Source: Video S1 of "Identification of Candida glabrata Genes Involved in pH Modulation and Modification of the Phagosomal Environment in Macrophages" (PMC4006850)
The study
The authors infect human and mouse macrophages with the pathogenic yeast Candida glabrata and examine the compartments (phagosomes) that hold the yeast after uptake, including their acidity, and the fate of the fungus.

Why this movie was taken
To follow individual macrophages and yeasts live over many hours. Mouse RAW264.7 macrophage-like cells were infected with viable C. glabrata (about 4 yeasts per macrophage); no drug was added. Grey is transmitted-light brightfield; the yeasts are the small oval bodies, with no separate colour. Red is LysoTracker Red, a dye that accumulates in acidic compartments, added 1 h before infection and kept present throughout. Single panel, 630× magnification, one picture every 5 min, 145 frames; the printed clock runs from 00 to 12:00 (12 h). Scale bar 10 µm. Red arrows numbered 1–3 were added by the authors to mark macrophages of interest.

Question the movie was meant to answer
What happens over time to yeasts taken up by macrophages, and does LysoTracker signal appear around them, in which cells and when?

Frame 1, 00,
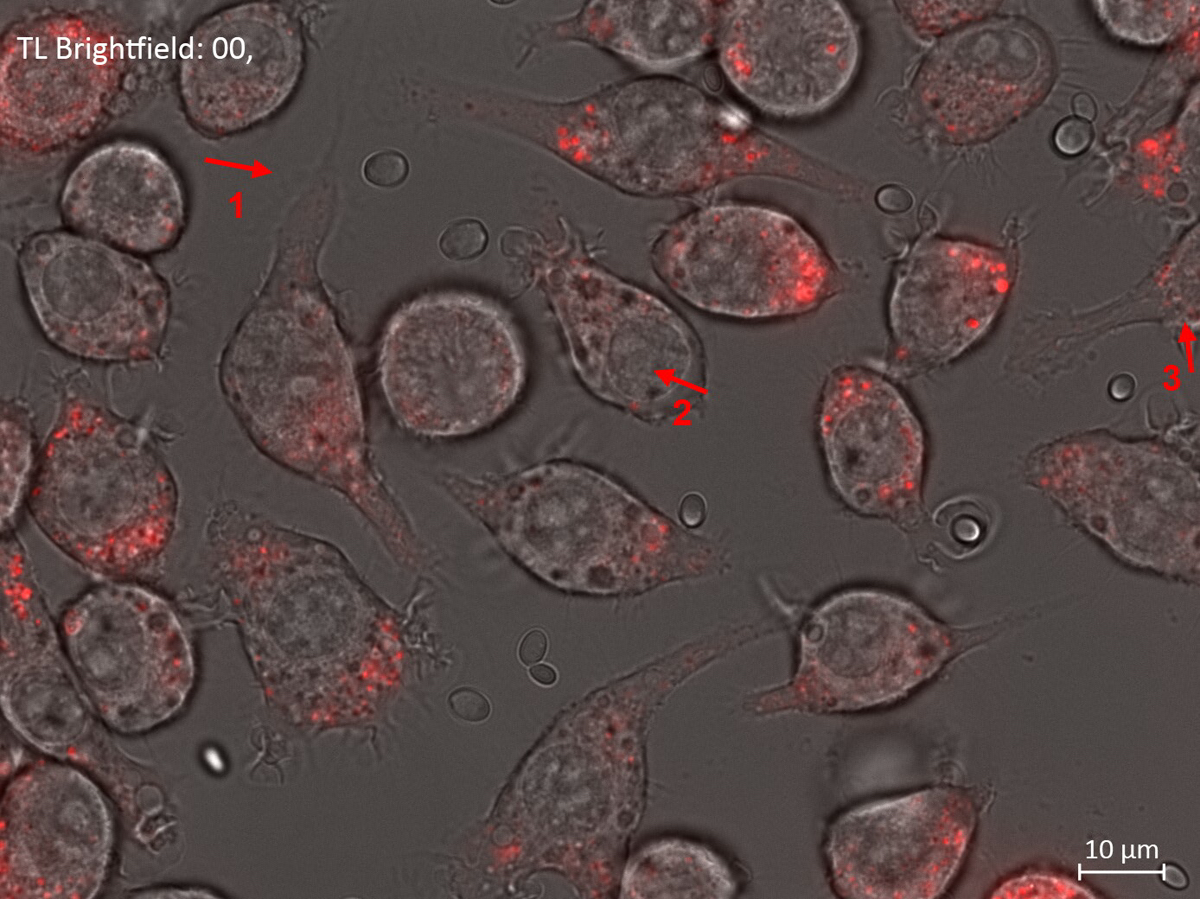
The macrophages are resting on the substrate with their acidic compartments already loaded with LysoTracker, and most yeasts are still outside them, so this is close to a pre-uptake baseline. A macrophage normally binds a yeast through surface receptors, pushes actin-driven membrane around it and seals it into a phagosome. That phagosome then matures: proton pumps acidify it, and fusion with lysosomes delivers digestive enzymes. LysoTracker is a weak base trapped where pH is low, so signal filling or ringing a yeast-holding compartment would suggest acidification, though lysosomes merely docked around it could look similar. The experiment asks whether that happens, and whether *C. glabrata* dies, persists or multiplies inside.

For now the dye marks small puncta, probably lysosomes and late endosomes, often clustered at one side of the cell and varying widely in brightness between neighbours. That variation matters when judging later signal. Many macrophages carry ruffles and fine protrusions, and some have long extensions, as expected of motile, surface-probing cells. The smooth oval yeasts, roughly 4–5 µm long, lie mainly between them; a few bear buds, indicating growth. One yeast, beside a small macrophage's tip, is bordered by a curved membrane fold, probably a phagocytic cup forming. The large round body in macrophage 2 is most likely its nucleus.

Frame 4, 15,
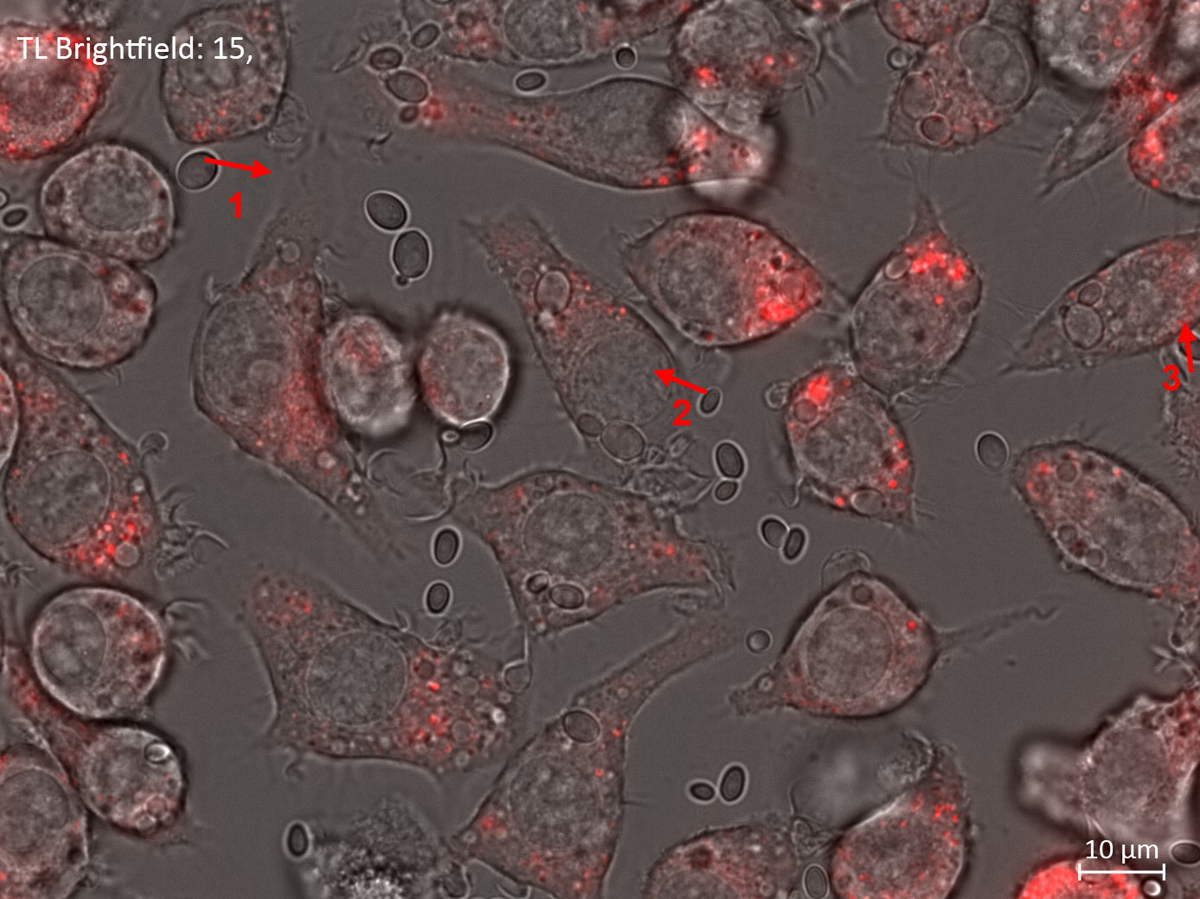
The macrophages have begun rapid uptake: within 15 minutes many contain yeasts. The small macrophage with the suspected phagocytic cup drew its yeast into its tip within 5 minutes and now holds it inside the cell body, which supports the earlier reading. Macrophage 2 now has one oval yeast near its leading end and probably two at the opposite end. Macrophage 3 holds a large yeast beside a smaller one, and the large one carries a nub about 1 µm wide, probably a young bud. More yeasts have drifted or settled into view, so supply is still rising.

LysoTracker still marks mainly separate puncta. In several cells these lie right beside new phagosomes, yet most yeasts have no clear ring or filling. A few show a faint border that could be overlapping lysosomes. In mouse peritoneal macrophages a LysoTracker halo formed about 4 minutes after *C. glabrata* was enclosed (PMC9589029), so signal could already have appeared, but these phagosomes are too young to infer a block.

A rounded macrophage between macrophage 2 and an elongated neighbour was in mitosis: it elongated and split into two daughters, so host cells are proliferating during infection.

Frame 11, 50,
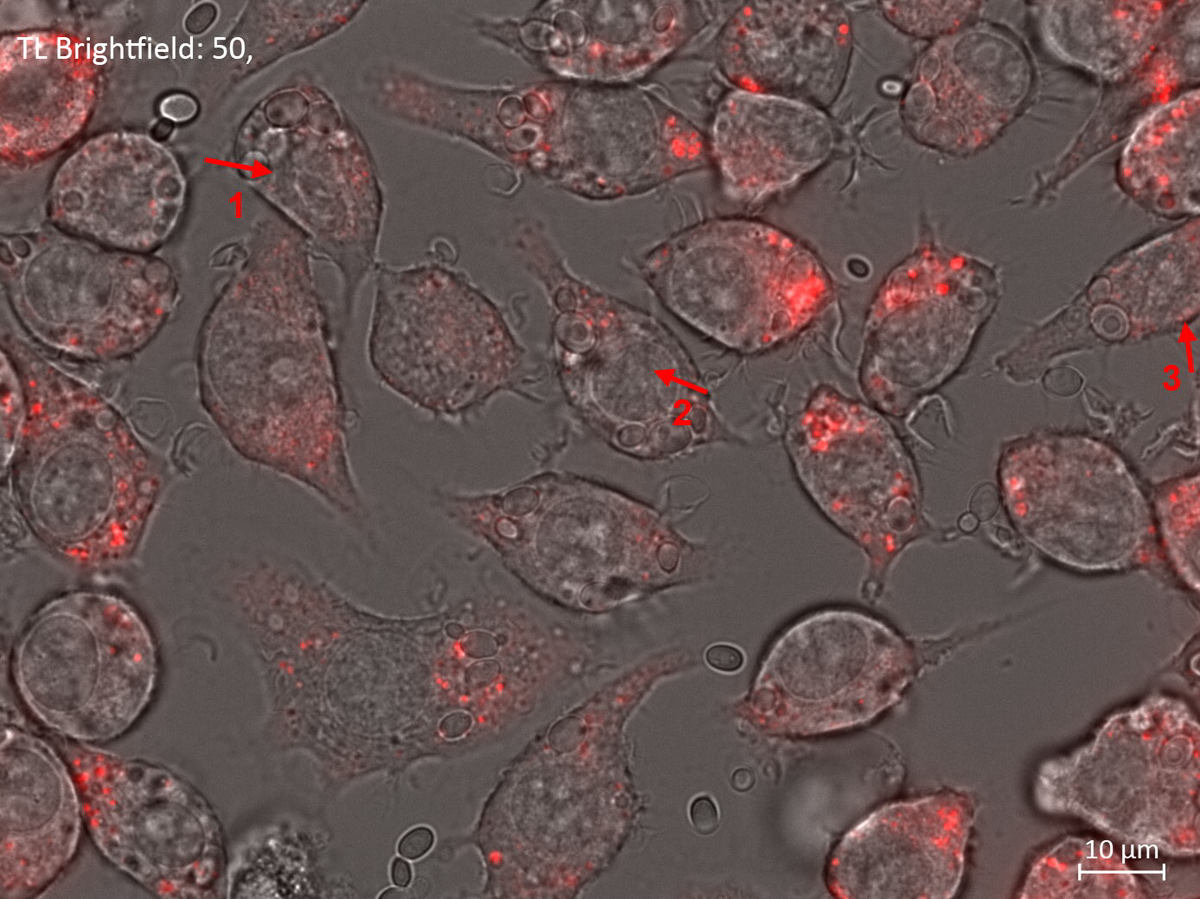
The macrophages have cleared much of the free yeast, while their phagosomes still show little sign of acidifying. Macrophage 1 is one of the two new daughter cells. It slid along the elongated neighbour toward a group of yeasts and now holds several oval bodies at its leading end, so a cell barely out of division can already crawl and apparently engulf. Its sister spread in place, with ruffles and no obvious yeast.

Macrophage 3 gives direct evidence that an engulfed yeast can grow. The nub on its larger yeast has enlarged in place, from about 1 µm at 00:15 to nearly 3 µm by 00:40, as an intracellular bud would. The inner circle now seen in the mother is probably its vacuole, and neither mother, bud nor neighbouring yeast is ringed by LysoTracker. In brighter cells, yeasts sit among dye-filled puncta but stay dark inside. Because the lysosomes stay acidic, dye failure is unlikely; the phagosomes probably have not acidified strongly or fused fully with lysosomes. Since *C. glabrata* phagosomes in peritoneal macrophages acidified within minutes (PMC9589029), this delay is becoming notable, though newer uptake blurs phagosome age.

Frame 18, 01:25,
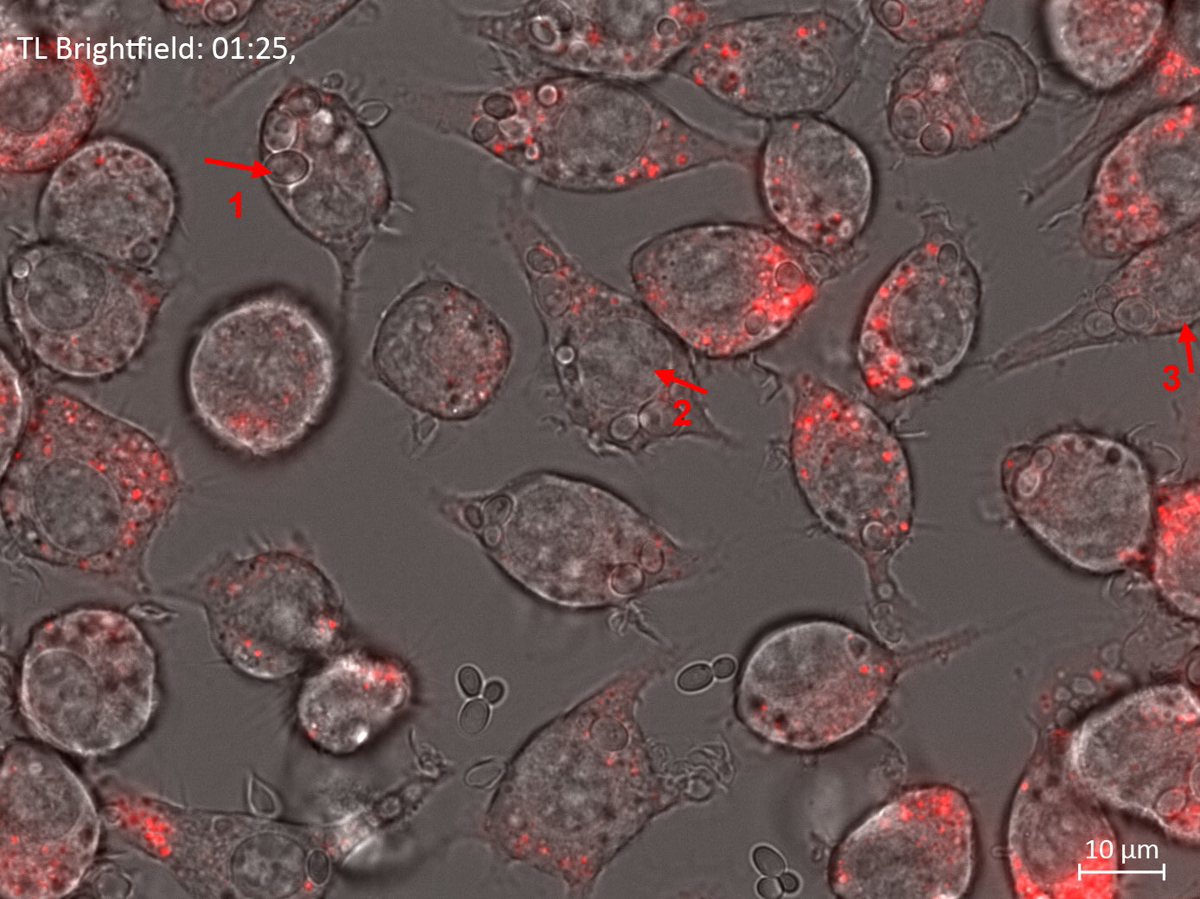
The macrophages keep engulfing yeasts and appear to keep dividing, yet yeast-holding phagosomes remain largely without LysoTracker inside. A budded yeast beside the cell below macrophage 3 was taken in within about 10 minutes, and macrophage 1 now holds a large oval yeast at its flank, again unringed. In the brightest cells, yeasts lie among dye-filled puncta that partly border them, which fits lysosomes clustering nearby without clear acidification. Macrophage 3's yeasts remain dark after more than an hour, so young phagosome age explains the weak signal less well.

The broad, flat macrophage that held yeasts retracted, rounded and then separated into two bodies within about 25 minutes, probably mitosis; how its yeasts were shared out is unclear. Macrophage 1's elongated neighbour has also rounded, perhaps to divide.

The fungus is growing both outside and inside. Free yeasts now carry prominent buds, and the bud on macrophage 3's engulfed yeast has reached about 3 µm, over half the width of its mother, which it still touches. The compartment around it has therefore not stopped growth.

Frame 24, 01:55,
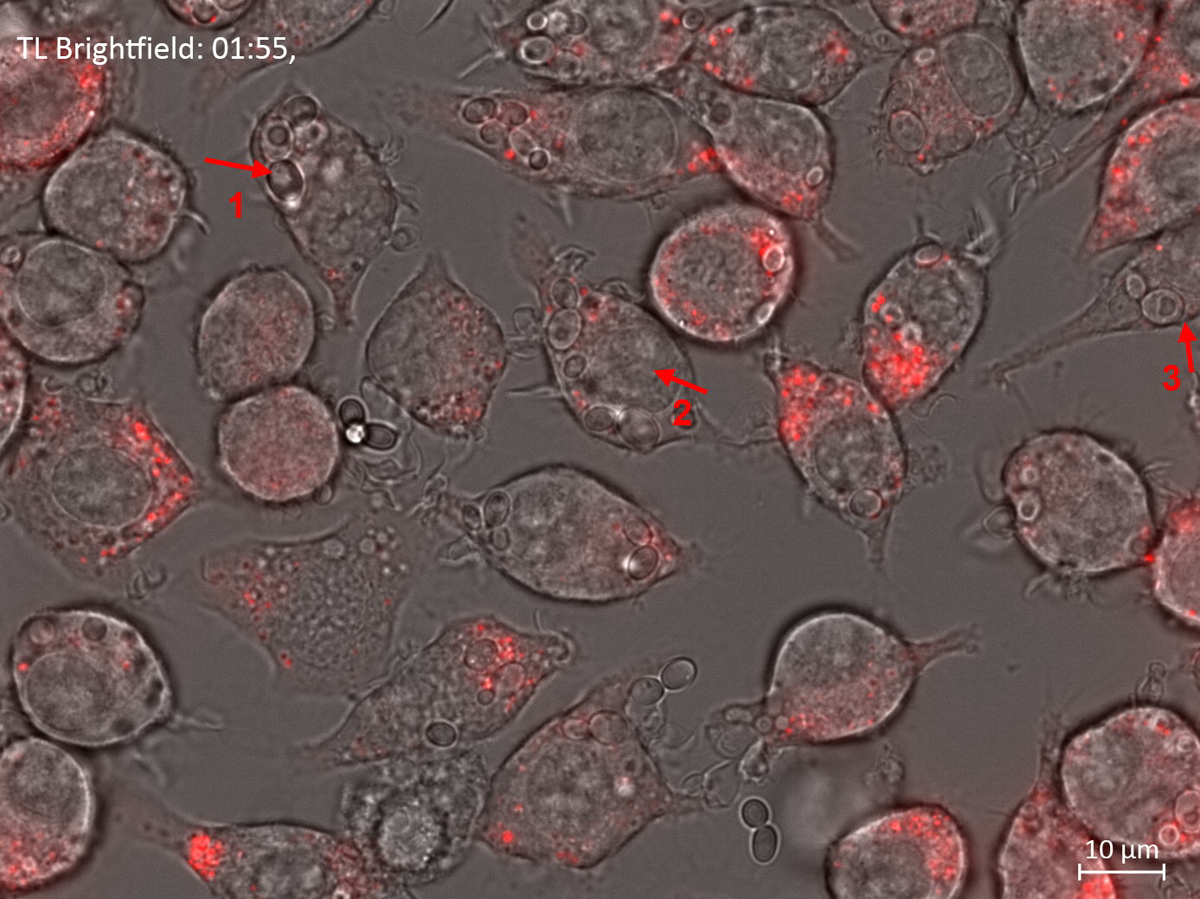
Macrophages go on dividing while carrying yeasts, and their acidic lysosomes mostly remain separate from the phagosomes. Macrophage 1's rounded neighbour elongated at 01:35 and was cleaved into two by 01:40, confirming the suspected mitosis. The LysoTracker-rich cell beside macrophage 2 has now rounded, its puncta spreading from one pole around the periphery with yeasts still inside; it is probably entering mitosis. The earlier daughters have flattened out: one clearly carries yeasts, but none is obvious in the other, suggesting unequal inheritance.

In two touching macrophages, lysosomes gather toward the contact while a yeast at each cell's opposite end stays dark inside. Acidic organelles are therefore abundant, yet these phagosomes have not visibly acquired their contents. The yeast-bearing daughter is a possible exception, with dye closely bordering round bodies, though docked lysosomes could explain it.

Macrophage 3 now holds a group of three: the large yeast with its inner circle, probably the vacuole, the former bud beside it, now close to yeast size, and the smaller yeast taken up with it. All three stay unringed.

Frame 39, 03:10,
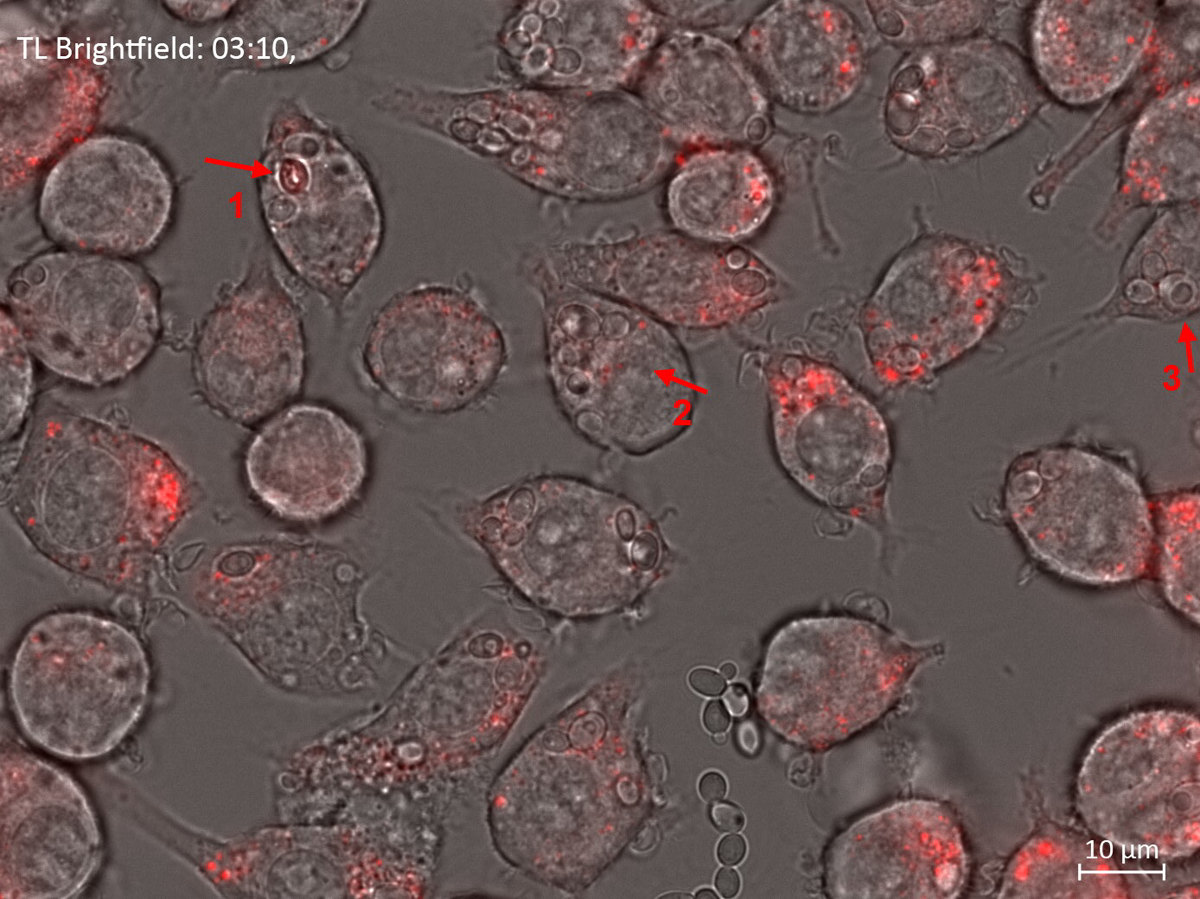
Macrophage 1 now holds the first yeast that fills with LysoTracker, and the yeast changes before the dye arrives. Its contents are smooth at 02:30 and coarsely granular at 02:35; dye then appears inside its outline by 02:45 and persists, while neighbouring yeasts in the same cell stay dark. That order fits a yeast damaged inside its phagosome. In *C. albicans*, LysoTracker stays peripheral around live cells but penetrates dead ones (PMC4324242), so this yeast is probably dead or dying, in an acidic compartment; nothing here reports viability directly. Yeasts sharing one cytoplasm can therefore differ in fate.

The suspected mitosis beside macrophage 2 was real: the cell cleaved by 02:10, leaving one daughter richer in lysosomes and the other carrying an obvious yeast pair as it spread. The touching macrophages separated by 02:45; one then redistributed its lysosomes along its flank, so that clustering was reversible.

Outside, a free pair budded into a chain of about five, showing rapid growth. Small bodies also appear beside yeasts in macrophages 1 and 2, suggesting further intracellular budding, though later uptake or focus could contribute there.

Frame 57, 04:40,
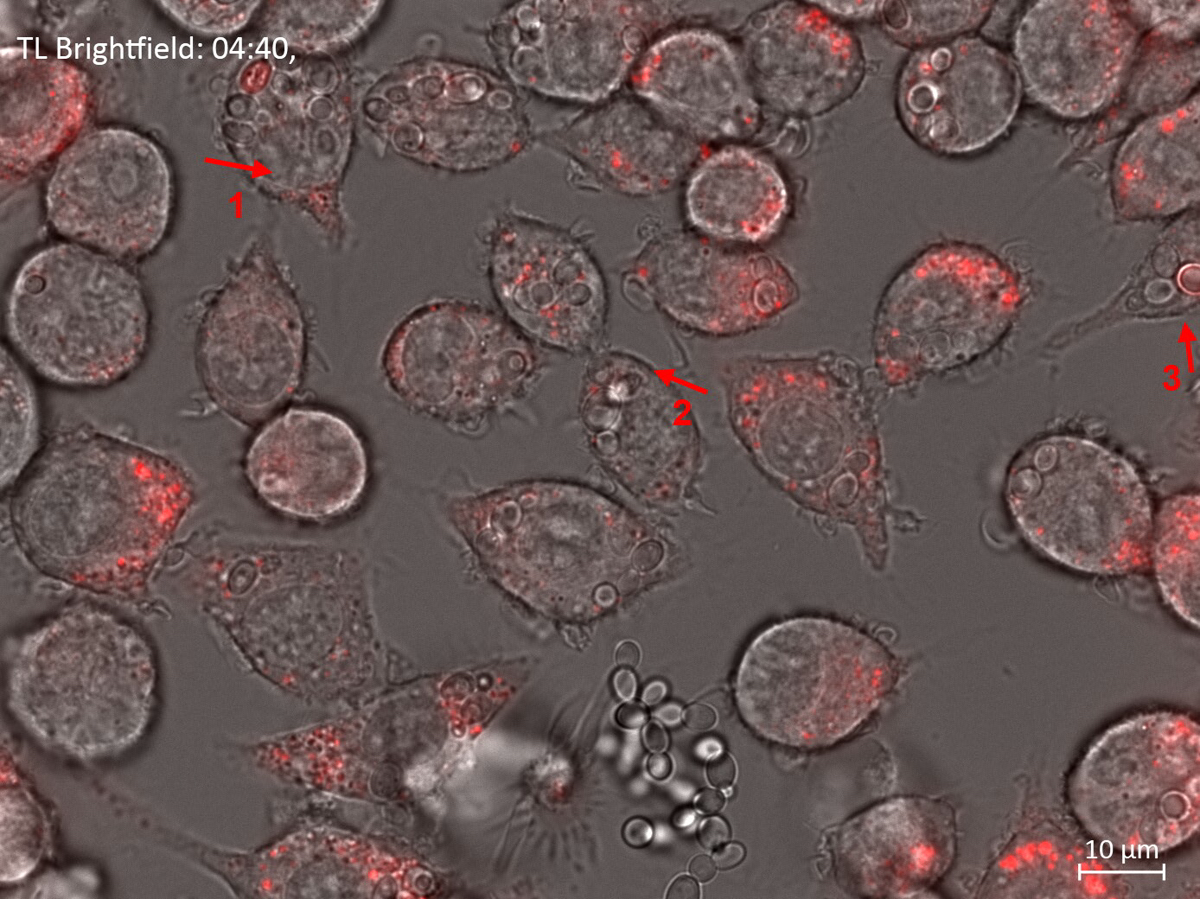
Macrophage 1 now separates two fates within one cell: its LysoTracker-positive yeast stays a single, stained oval, about 5 by 4 µm, while the unstained bodies around it have become more numerous. That favours budding in weakly acidified phagosomes, although later uptake could contribute.

Macrophage 3 shows a second LysoTracker pattern. The cell rounded briefly around 03:35 and respread, carrying the same group of yeasts back into view; between 03:50 and 04:05 a rim then formed around the large yeast with the inner circle, while its partners stayed dark. A phagosome can thus acidify almost four hours after uptake, beside others that have not.

Macrophage 2 rounded by 03:40 and its furrow pinched it into two yeast-carrying halves by 04:10. An oval the size of a small yeast lies in the narrow neck still joining them. A yeast-laden neighbour above it also divided, but one daughter received nearly all the visible yeasts. Division can thus dilute or concentrate fungal load.

Outside, free yeasts have grown into a multilayered cluster. The macrophage beside them rounded and partly left focus, leaving radiating retraction fibres; tilted division or detachment are both possible.

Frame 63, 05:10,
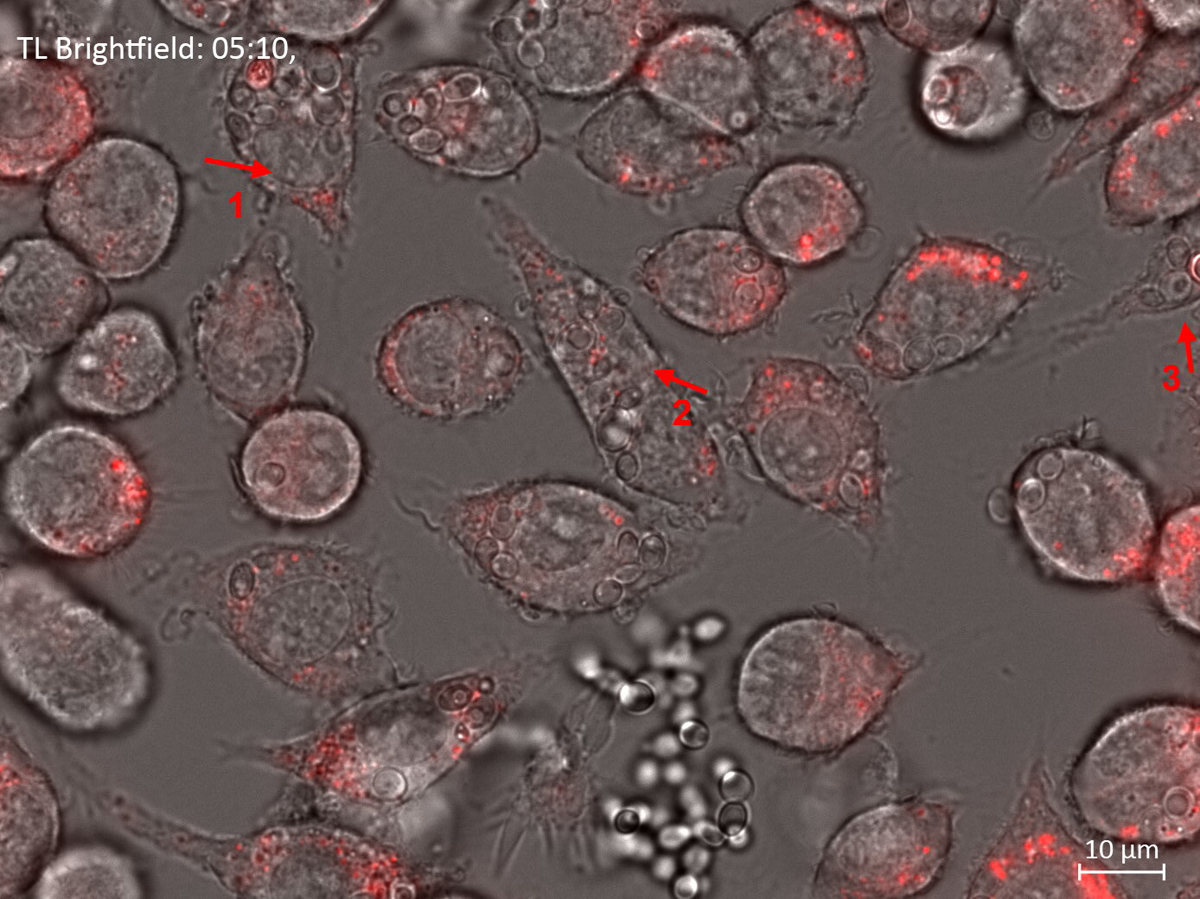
Macrophage 2's division has reversed, apparently around an engulfed yeast. Its two halves stayed joined by a narrow neck, with the small oval still lodged in it, until about 04:55. The neck then widened, the yeasts at it moved into the common cytoplasm, and by 05:10 the halves form one long, spindle-shaped cell with no visible boundary. Probably the furrow closed down to a bridge but could not complete abscission, then regressed, which would leave a binucleate macrophage with its yeasts pooled again. In *C. albicans*-infected macrophages, hyphae spanning both daughters were linked to failed division and refusion on average 45 minutes after cytokinesis began (PMC3430961); here it took about an hour. Obstruction by the yeast fits, but one case cannot prove it.

Elsewhere, division proceeds. A large round cell at the edge cleaved into two by about 05:00, and another has elongated as if in anaphase. The LysoTracker-rich macrophage between them rounded within about 5 minutes, leaving retraction fibres, probably entering mitosis.

Macrophage 1 still has one dye-stained yeast among many unstained ones, and arrow 3's rim persists, so both patterns last beyond a transient. Free yeasts keep piling upward.

